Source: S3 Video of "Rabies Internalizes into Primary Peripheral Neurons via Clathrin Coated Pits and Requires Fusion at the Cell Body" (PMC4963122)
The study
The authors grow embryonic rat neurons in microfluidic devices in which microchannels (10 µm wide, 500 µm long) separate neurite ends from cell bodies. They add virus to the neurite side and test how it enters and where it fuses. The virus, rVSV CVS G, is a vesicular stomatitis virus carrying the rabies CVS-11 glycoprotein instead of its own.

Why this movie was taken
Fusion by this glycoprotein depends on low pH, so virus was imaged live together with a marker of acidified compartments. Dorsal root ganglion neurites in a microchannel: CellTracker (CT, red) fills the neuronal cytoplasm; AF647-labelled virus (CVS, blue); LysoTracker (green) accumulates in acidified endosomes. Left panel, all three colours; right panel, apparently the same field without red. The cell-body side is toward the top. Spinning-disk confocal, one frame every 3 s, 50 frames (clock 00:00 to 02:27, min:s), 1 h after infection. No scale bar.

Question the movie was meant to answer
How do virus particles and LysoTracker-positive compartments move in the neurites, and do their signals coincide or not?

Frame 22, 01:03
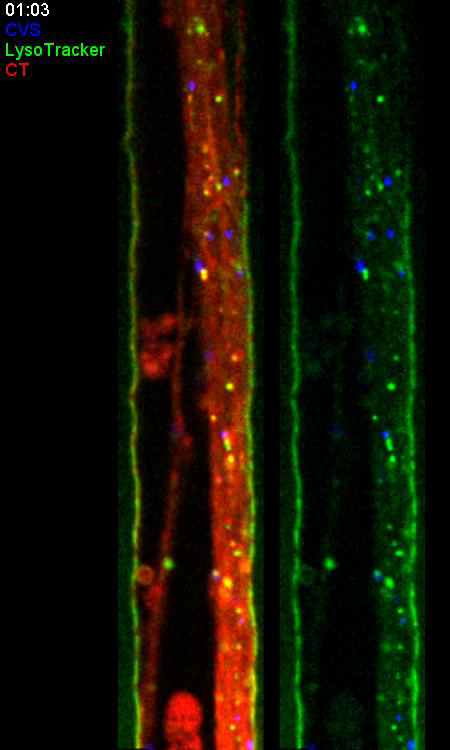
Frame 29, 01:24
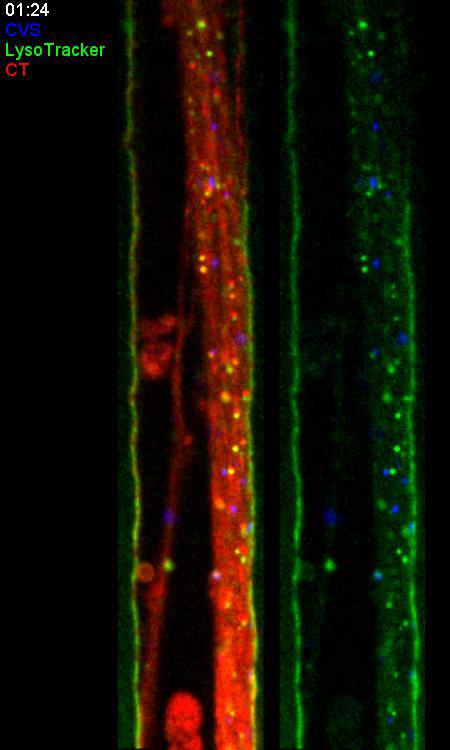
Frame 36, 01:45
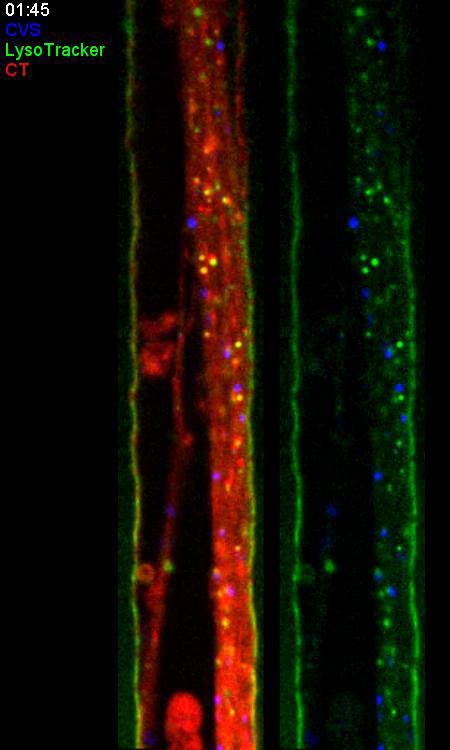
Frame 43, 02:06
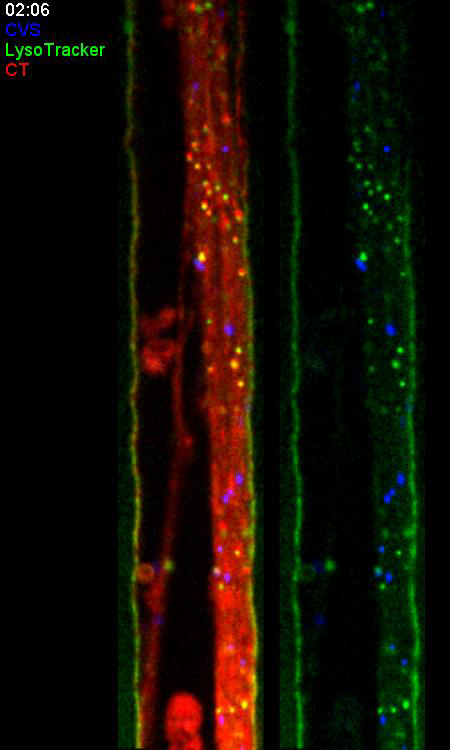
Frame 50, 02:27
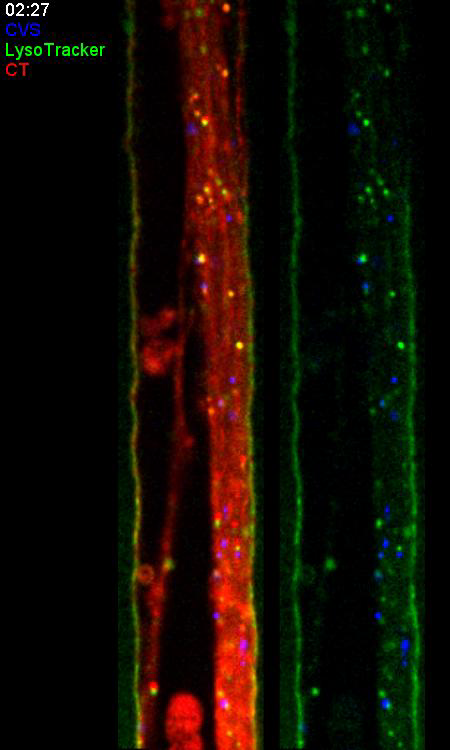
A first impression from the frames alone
A long-stalled acidic compartment appears to gain a lasting virus partner, so a stationary double-positive site may form on camera. Seen: one acidic compartment moves somaward early, slows and stays at nearly the same place from about 00:54. It resolves into two spots by 01:24. Virus reaches the site by 01:51, the two dye spots become one by 02:06, and virus and dye remain together to 02:27. Earlier viruses touched the same compartment and left within seconds. Inference: a parked acidic endosome may be a place where a virus carrier docks or fuses, which could also explain the stationary double-positive spot present from 00:00. That would be delivery to a fixed acidic station rather than acidification of the carrier during transport. Stalled neighbours in adjacent axons are still possible, because virus and dye stay slightly offset.

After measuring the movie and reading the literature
Virus lingers beside one parked acidic spot
At one site in one movie, virus carrying the rabies glycoprotein lingered beside a parked acidic compartment in a nerve fibre bundle, about a third of a micrometre to one side; whether they touched or shared a fibre could not be tested, and delivery into the compartment was not seen.

This is one site in one movie, and the decisive tests cannot be run: nothing here shows whether virus and acidic compartment share an axon, touch, or fuse.

The virus carries the rabies glycoprotein, which fuses only at low pH, so where virus meets acid matters. The first reader saw an acidic compartment park in a neurite bundle and gain a lasting virus partner, and proposed a fixed acidic station.

What is seen. A bright LysoTracker spot creeps toward the cell bodies, slows by frame 18, is resolved as two spots from frame 29 and as one from frame 43. Virus is detected within 3.4-8.3 pixels of it in 13 of 13 frames from 38 to the end. The wall does not drift in the frames checked.

Two details change the meaning. There is more than one virus: two are resolved at frames 40-42, and from 47 one moves away from the cell bodies while one stays. And in five of five unblended frames the virus that stays is centred 3.8 ± 0.4 pixels to the left of the dye, about 0.35 µm in all; three other frames are blends. Virus and dye elsewhere in the field show no such shift. The two-to-one change is the brighter dye spot moving about 1.1 µm onto the dimmer one, beside which virus already sat. Its summed signal rises briefly, then falls back, so merging, overlap and bleaching of the dim spot all remain.

What goes against a chance neighbour. A stay this long is rare at matched sites (P 0.017-0.046, uncorrected, site chosen by eye). Two of ten virus pauses in the movie have a steady dye partner, above the null mean of 0.01, though one was there from the start and the other has weak dye. Virus lies on dye more often than chance overall (14.5% against 5-6%). One earlier visitor was to the right, so there is no single virus lane.

Neither other movie has LysoTracker. S1 shows that virus stalls are ordinary: 36 sites, with 12 of 48 testable stalls clearly beginning on camera.

The paper reports no colocalization in microchannels, while its Discussion allows a minority. Blocking acidification on the neurite side did not lower infection (Fig 8). Others describe rabies virus travelling with acidic carriers and pausing, and stalled cargo holding up other cargo.

The best reading, inferred, is a pause beside a stopped acidic organelle (about 60%), with contact in the same axon a serious rival (about 30%). Delivery or fusion is not shown. What is left as new is a single example, of low interest until it is repeated in sparse neurites with faster imaging and a fusion reporter.

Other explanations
1) Contact in the same axon without mixing, passive (crowding) or tethered: about 30%. For: points a, c, d and e above; 0.35 µm would fit two touching organelles. Against: steady offset; one virus leaves. Not separable from the best reading here.
2) Fusion with, or delivery into, a fixed acidic station: about 5%. For: two dye spots become one as virus is present, and dye sum is briefly higher in frames 43-46. Against: virus and dye are never closer than 3.4 px in frames 38-50; virus was beside the upper spot at 41, before the bright spot got there at 43; the dye sum does not stay up.
3) Artefact: about 5%. Walls are stable in frames 43-50, frames are not repeated, field offset is near 0. Green falls from 41 to 15 over the movie, so disappearance of the dim dye spot may be bleaching or focus.
The old double-positive at (378,574) was present at frame 1, offset 0.65 px in x and 2.4 px in y over 45 frames; how it formed is not on camera. A pause from frame 39 at (381,545-555) has dye offset near 0 but mostly weak green, so it is unresolved.

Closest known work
Nearest opened: PMC4148448 (passages). RABV in DRG axons; 75.9% of particles colocalise with LysoTracker against 23.6% with random frames, and travel with it; stop-and-go motion; Movie S9 shows a stationary RABV particle met by p75NTR, pausing again after it leaves. Same: pauses and encounters en route. Differs: acid travels with the virus; no parked acidic partner.
PMC6823667 (passages): review; stationary cargo can impede any moving cargo and build up stalled cargo. Same: the general explanation. Differs: no virus or acid marker in the passages read. It cites Che et al. 2016 (PMC4695265), not readable, known only by title.
PMC2677547 (passages): CAV-2 adenovirus in non-acidic axonal carriers, with pauses and resumptions.
PMC6070286 (passages): RABV stalls in kymographs.
Searches 19-22, 27, 28, 36, 37 gave no paper on virus delivery to a fixed acidic station in axons. Left as new: only one example of a virus carrying rabies glycoprotein lingering beside a parked LysoTracker-positive spot.

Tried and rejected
Fusion or delivery: not supported. Colour shift as cause of the offset: no -4 px peak elsewhere; the earlier average over 92 pairs is weaker evidence because pairs were selected within 3 px. Stage drift: not found. Lasting dye gain: not found, brief rise in frames 43-46 only. Fixed-position random sites (4.9% for 8 or more frames) replaced by the matched moving null, which favours a non-random stay. A single virus lane left of the dye: not upheld, frame 25 is to the right. '49 of 51 S1 stalls start on camera': withdrawn, since links break and restart at the same sites; 12 of 48 are clear new arrivals. Stationary-dye control list: dominated by channel walls, not used. The back-traced dye track before frame 17 in a check follows another spot and was not used.

